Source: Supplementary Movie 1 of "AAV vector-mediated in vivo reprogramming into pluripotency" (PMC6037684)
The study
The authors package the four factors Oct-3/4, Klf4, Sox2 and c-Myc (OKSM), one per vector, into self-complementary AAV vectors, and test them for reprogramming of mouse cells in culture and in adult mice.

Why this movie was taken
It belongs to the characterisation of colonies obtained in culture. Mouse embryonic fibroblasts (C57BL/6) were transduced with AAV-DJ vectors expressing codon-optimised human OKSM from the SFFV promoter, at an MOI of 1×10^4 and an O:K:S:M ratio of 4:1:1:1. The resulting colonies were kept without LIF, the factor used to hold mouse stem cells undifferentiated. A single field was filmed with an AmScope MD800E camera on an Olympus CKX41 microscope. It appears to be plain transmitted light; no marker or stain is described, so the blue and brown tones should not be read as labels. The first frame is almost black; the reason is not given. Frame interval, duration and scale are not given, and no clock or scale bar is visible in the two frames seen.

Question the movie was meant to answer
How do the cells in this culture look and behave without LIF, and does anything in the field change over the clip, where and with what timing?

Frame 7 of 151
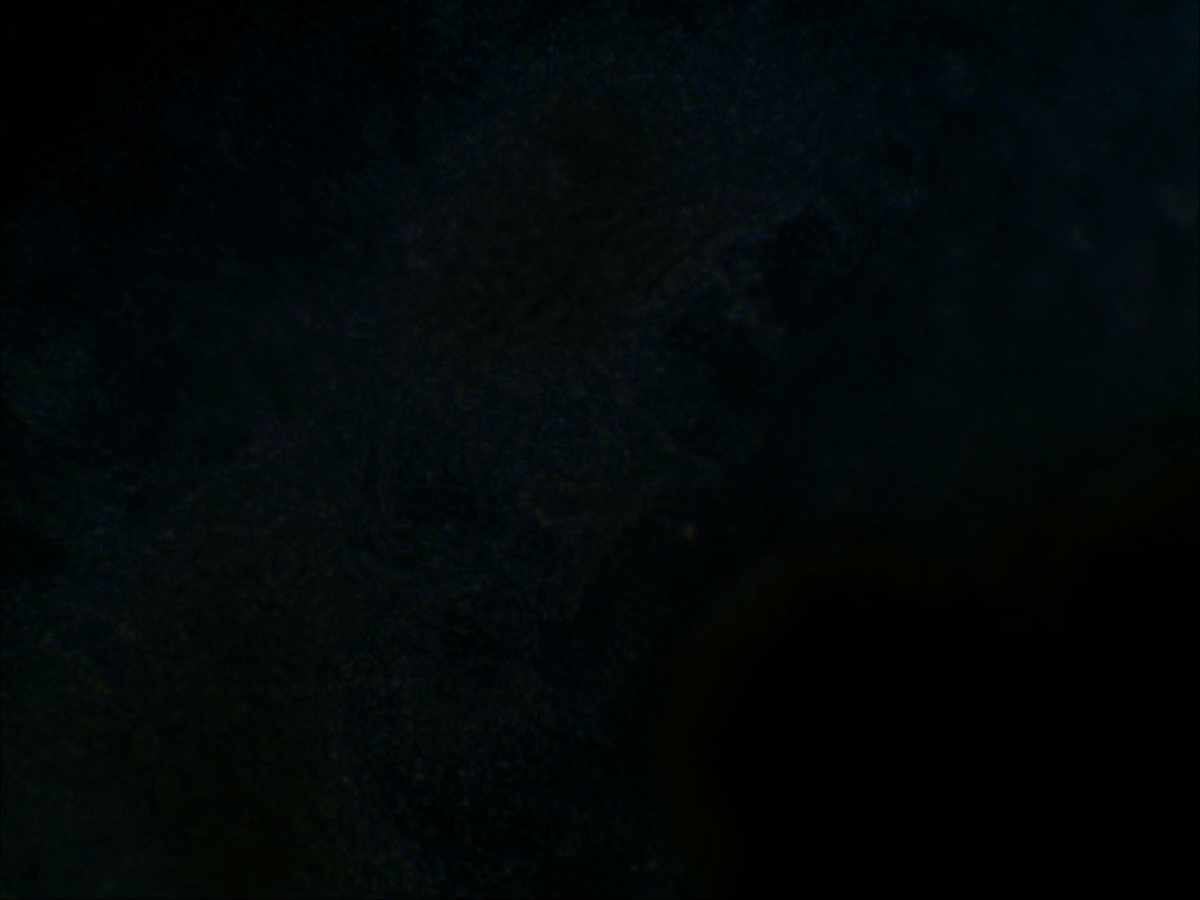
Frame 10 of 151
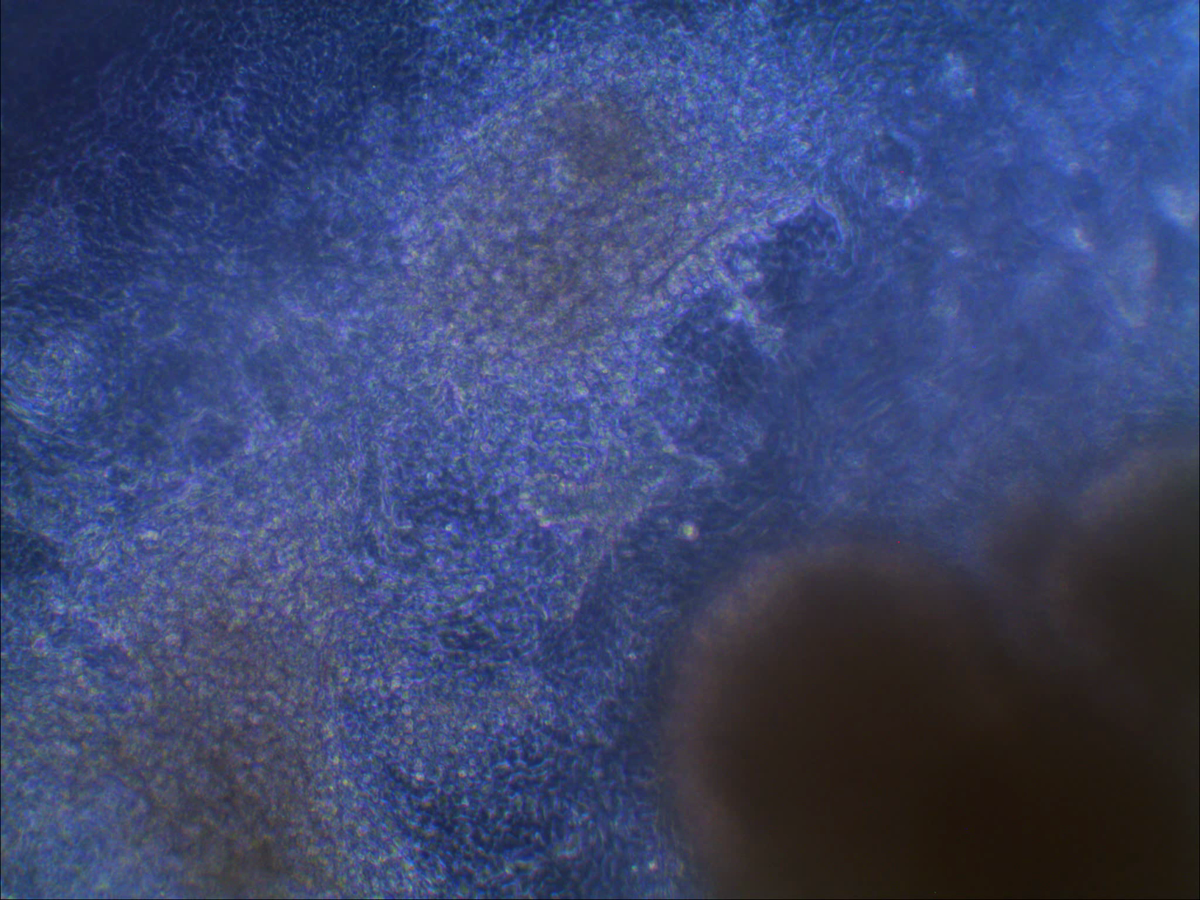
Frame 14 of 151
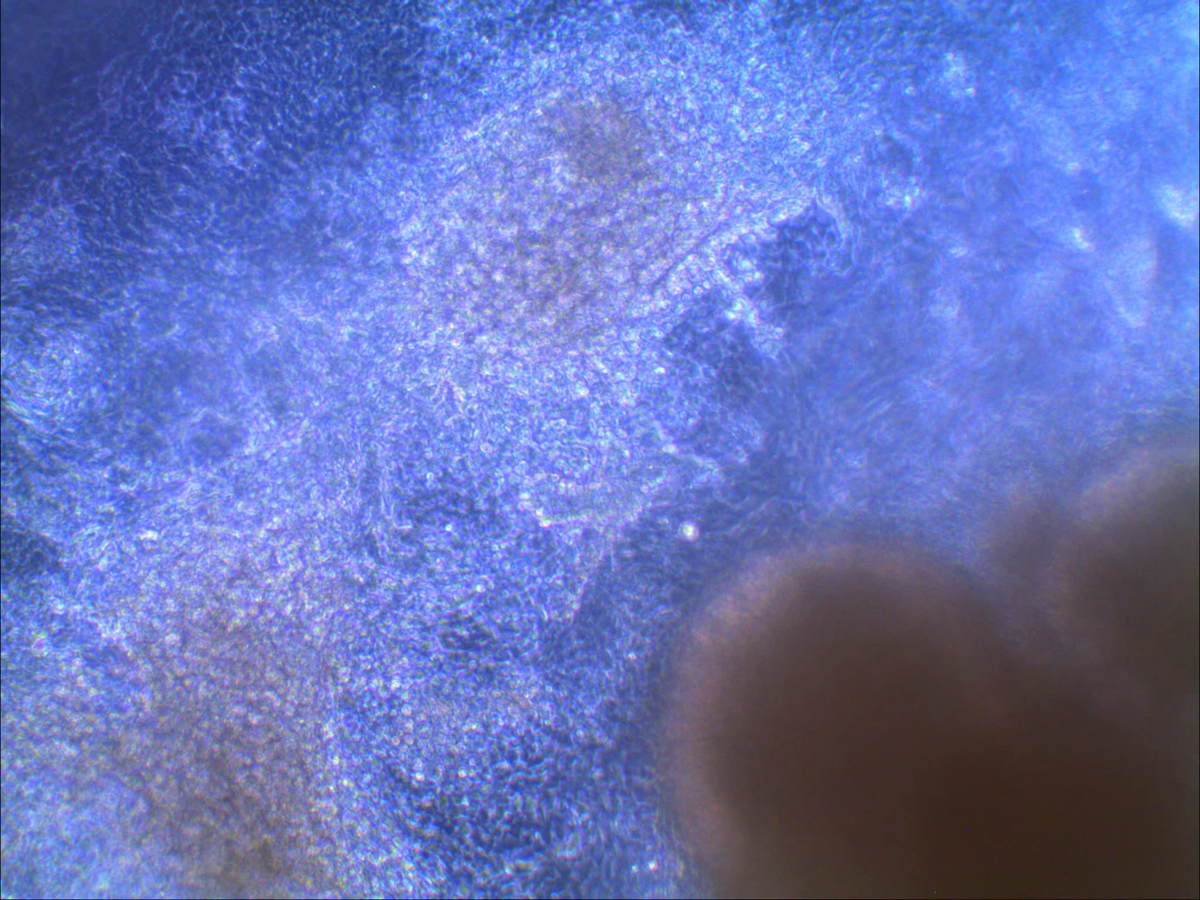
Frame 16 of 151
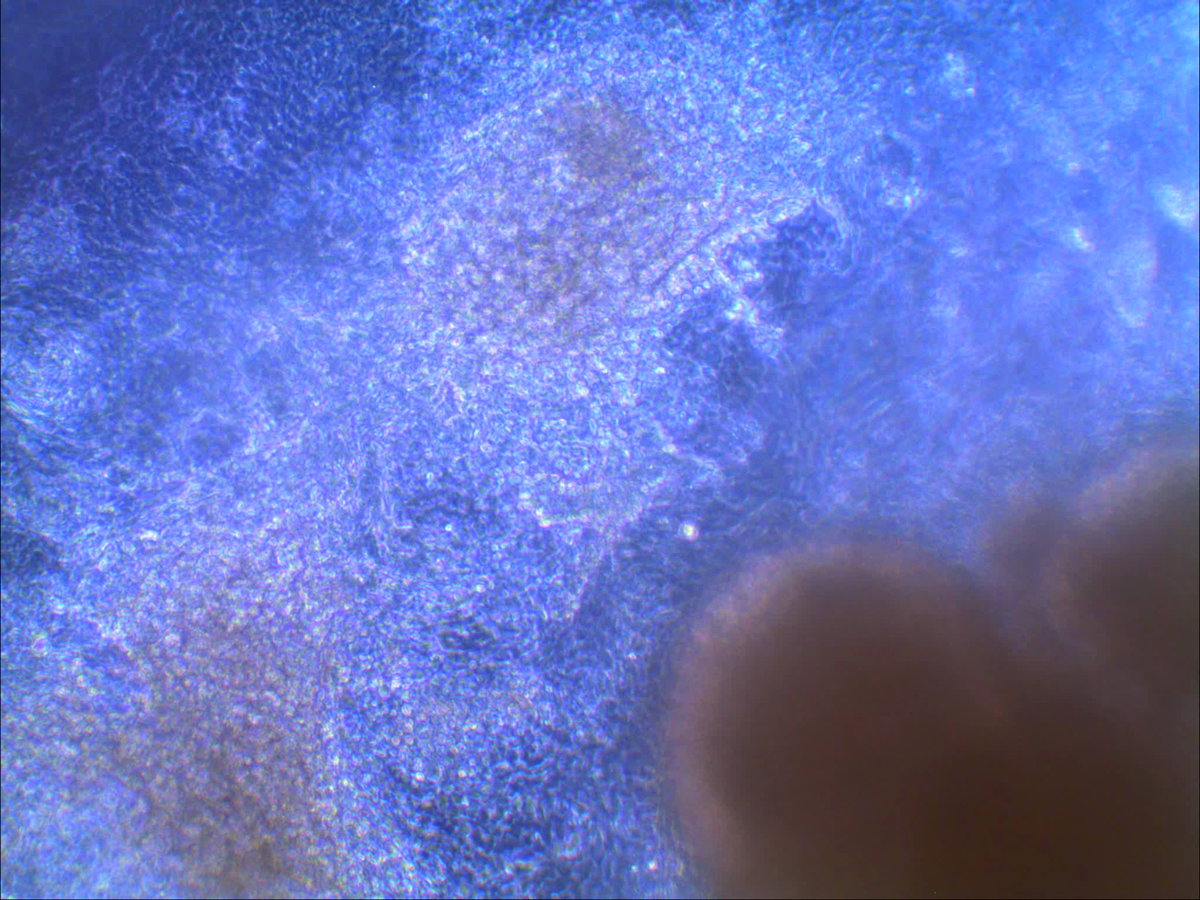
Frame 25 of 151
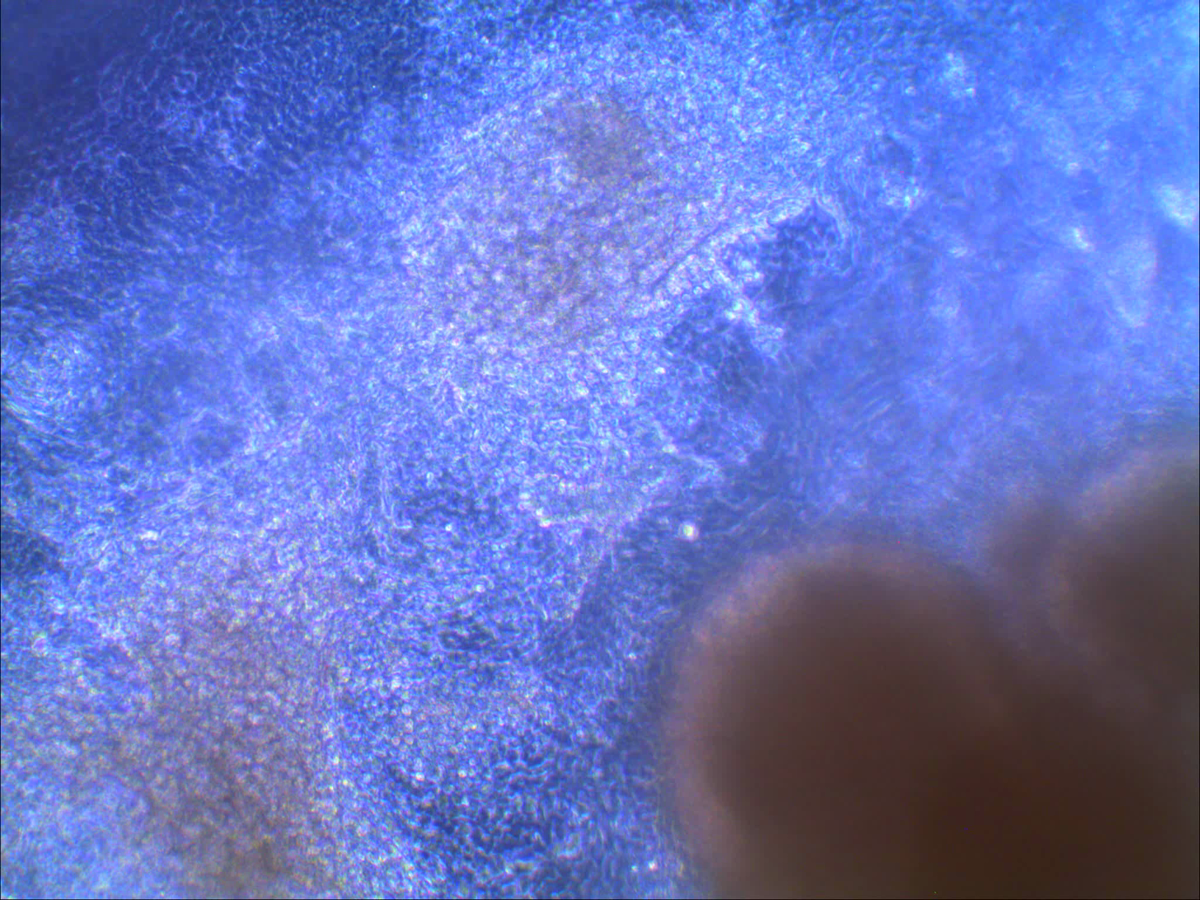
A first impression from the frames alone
Without LIF, part of the culture beats spontaneously: thirteen brief, reversible contractions. Seen: both mounds are drawn toward the bridge at frames 6-8, 19-20, 40-41, 51-52, 62-63, 72-73, 84-85, 94-95, 104-105, 113-115, 124-125, 134-135 and 145-147. The cells smear for about two to three frames, then return beside the same neighbours. The ragged edge, small bright body and aggregate barely move, which argues against stage motion. Established: mouse pluripotent cells released from LIF can form spontaneously beating cardiomyocytes. Inference: some descendants of AAV-OKSM-treated fibroblasts reached a functional muscle state with excitation-contraction coupling, most likely cardiac. This is the main behaviour in the clip, but no marker is shown, and the movie alone proves neither prior pluripotency nor an effect of LIF withdrawal.

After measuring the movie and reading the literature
Reprogrammed mouse cell patch beats like heart muscle
Part of a dish of mouse cells grown from virus-reprogrammed fibroblasts twitches rhythmically thirteen times while nearby debris stays still, as the authors themselves report, calling the cells most likely heart muscle.

A patch of this culture beats: 13 of the 13 events the first reader listed are there. What cannot be tested should come first. There is no cardiac stain, drug test, frame rate, culture with LIF or untreated control, so the movies alone prove neither heart identity nor an effect of removing LIF.

At each beat the cells of two dense mounds and the strip between them are pulled a short way for two or three frames and then return. Displacement averages 4.4 px in the upper mound, 4.9 in the bridge and 7.8 in the lower mound, against 0.06 to 0.11 px in debris, the dark aggregate and the right-hand sheet. All 12 beats after the dark opening exceed the largest quiet movement. A moving stage would carry the debris too, so the movement belongs to the tissue.

Some details need correcting. The upper mound moves toward the bridge, but the lower one moves almost straight right. Shortening sits in two areas on the inner sides of the mounds, and the outer rim stretches, so part of the moving area is probably dragged. Intervals average 10.75 frames, except one of 20.95 in which both mounds are silent: a skipped beat, or uneven frame timing.

The upper mound leads on 13 of 13 beats, by 0.42 frame on average. The delay grows with image row and hardly with column, as row-by-row camera readout could also produce. Movie 2 did not settle it, so I claim no conduction.

Movie 2 shows beating too: 11 of 11 measured beats at its main focus, with static surroundings. But its spots do not share one rhythm. A lower-left spot beats at about 8.9 frames, unrelated to the main focus at 12.3, and another is irregular. That is one field of each kind, too few for a rule.

The best explanation is contraction of cardiomyocytes that arose from the reprogrammed cells. Active contraction is nearly certain; cardiac identity, about 88%, is inferred. Skeletal or smooth muscle is the main rival. Fig. 1 and Supplementary Fig. 5 show pluripotency and germ-layer markers but no cardiac stain.

This is the authors' own result. Their text says iPSC without LIF became 'beating cells, most likely cardiomyocytes' and cites both movies; the file description repeats it. Beating cells from mouse or virus-made iPSC are well known, with markers and recordings elsewhere, and beat intervals of clusters have been measured by video. Only the numbers are added here.

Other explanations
1. Stage shake, drift or focus jump. Against: controls move 0.06-0.2 px while mounds move 4-8 px, with different directions in different regions; in Movie 2 spots beat at different times in the same field. Under 1%. 
2. Compression, duplicate-frame or exposure artefact. Against: near-duplicate pairs fall at quiet frames and the flow is a smooth shortening pattern. Under 1%. 
3. Skeletal or smooth muscle. For: no marker; pluripotent cells can make both; Movie 2 has irregular, uncoupled spots. Against: synchronous sheet-wide beats in Movie 1 and steady intervals; smooth muscle is normally slower (established knowledge), an argument weakened by the unknown frame rate. About 10%. 
4. Passive pulling of part of the moving area. For: the outer rim of the lower mound stretches while its inner flank shortens. Likely true in part; does not replace active contraction. 
5. Light-triggered twitching. Against: in Movie 1 the first beat starts at frame 6, before the brightness step at 8, and beats continue under constant light. For: both movies have a beat at frames 6-8, close to the step. About 1%. 
6. For the upper-to-lower delay: rolling shutter versus conduction. Row-linear lag (0.26-0.30 frame per 300 rows) favours readout; same-row differences of up to 0.25 frame do not fit readout alone but could be contraction shape. Movie 2 slope 0.12, 95% interval -0.005 to 0.29. Undecided.

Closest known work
PMC6037684 (opened; source): same movie, same conclusion and same caution; gives no numbers. This is the nearest; what is left as new is only the measurement (13 beats, intervals, one double interval, two shortening foci, uncoupled spots in Movie 2). 
PMC4415226 (opened): measles- and lentivirus-made human iPSC give contracting cardiomyocyte-like cells in movies; actinin and troponin stained. Differs: human, directed differentiation, markers shown. 
PMC3043062 (opened): mouse iPSC-derived cardiomyocytes via OP9 co-culture; beating human iPSC colonies with cTnT, calcium transients, action potentials. Differs: co-culture instead of LIF removal. 
PMC8178324 (opened): video-measured interbeat intervals and CV of cardiomyocyte clusters, including connected clusters. Same type of measurement; mouse primary and human ES-derived cells. 
PMC5805275 (abstract only): MUSCLEMOTION, a tool for such motion.

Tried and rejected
Conduction from upper to lower mound: 13 of 13 in sign, but lag follows image row; not claimed. 
Movie 2 lags between spots looked like noise; a check shows why: those spots are not on the same rhythm. In a check those two spots failed the test of moving with the main focus (0 of 11 beats above their own quiet maximum), which I report as evidence against a single rhythm there. One of 11 beats slightly exceeded the quiet maximum in each of four static Movie 2 control regions, from slow whole-field shifts. 
Hidden weak beat in the Movie 1 gap: none; correlation stays at or above 0.97 to frame 39 and the largest step at frames 22-38 is 0.21 px. Slow drift goes on through the gap, which argues against a frozen recording but does not prove even timing. 
Brightness steps show no clear row-by-row edge, so do not settle the readout question. Flow at debris and aggregate in frames 1-7 is meaningless. The irregular Movie 2 spot (A1) has low amplitude and out-of-focus texture, so its beat count is not trusted.

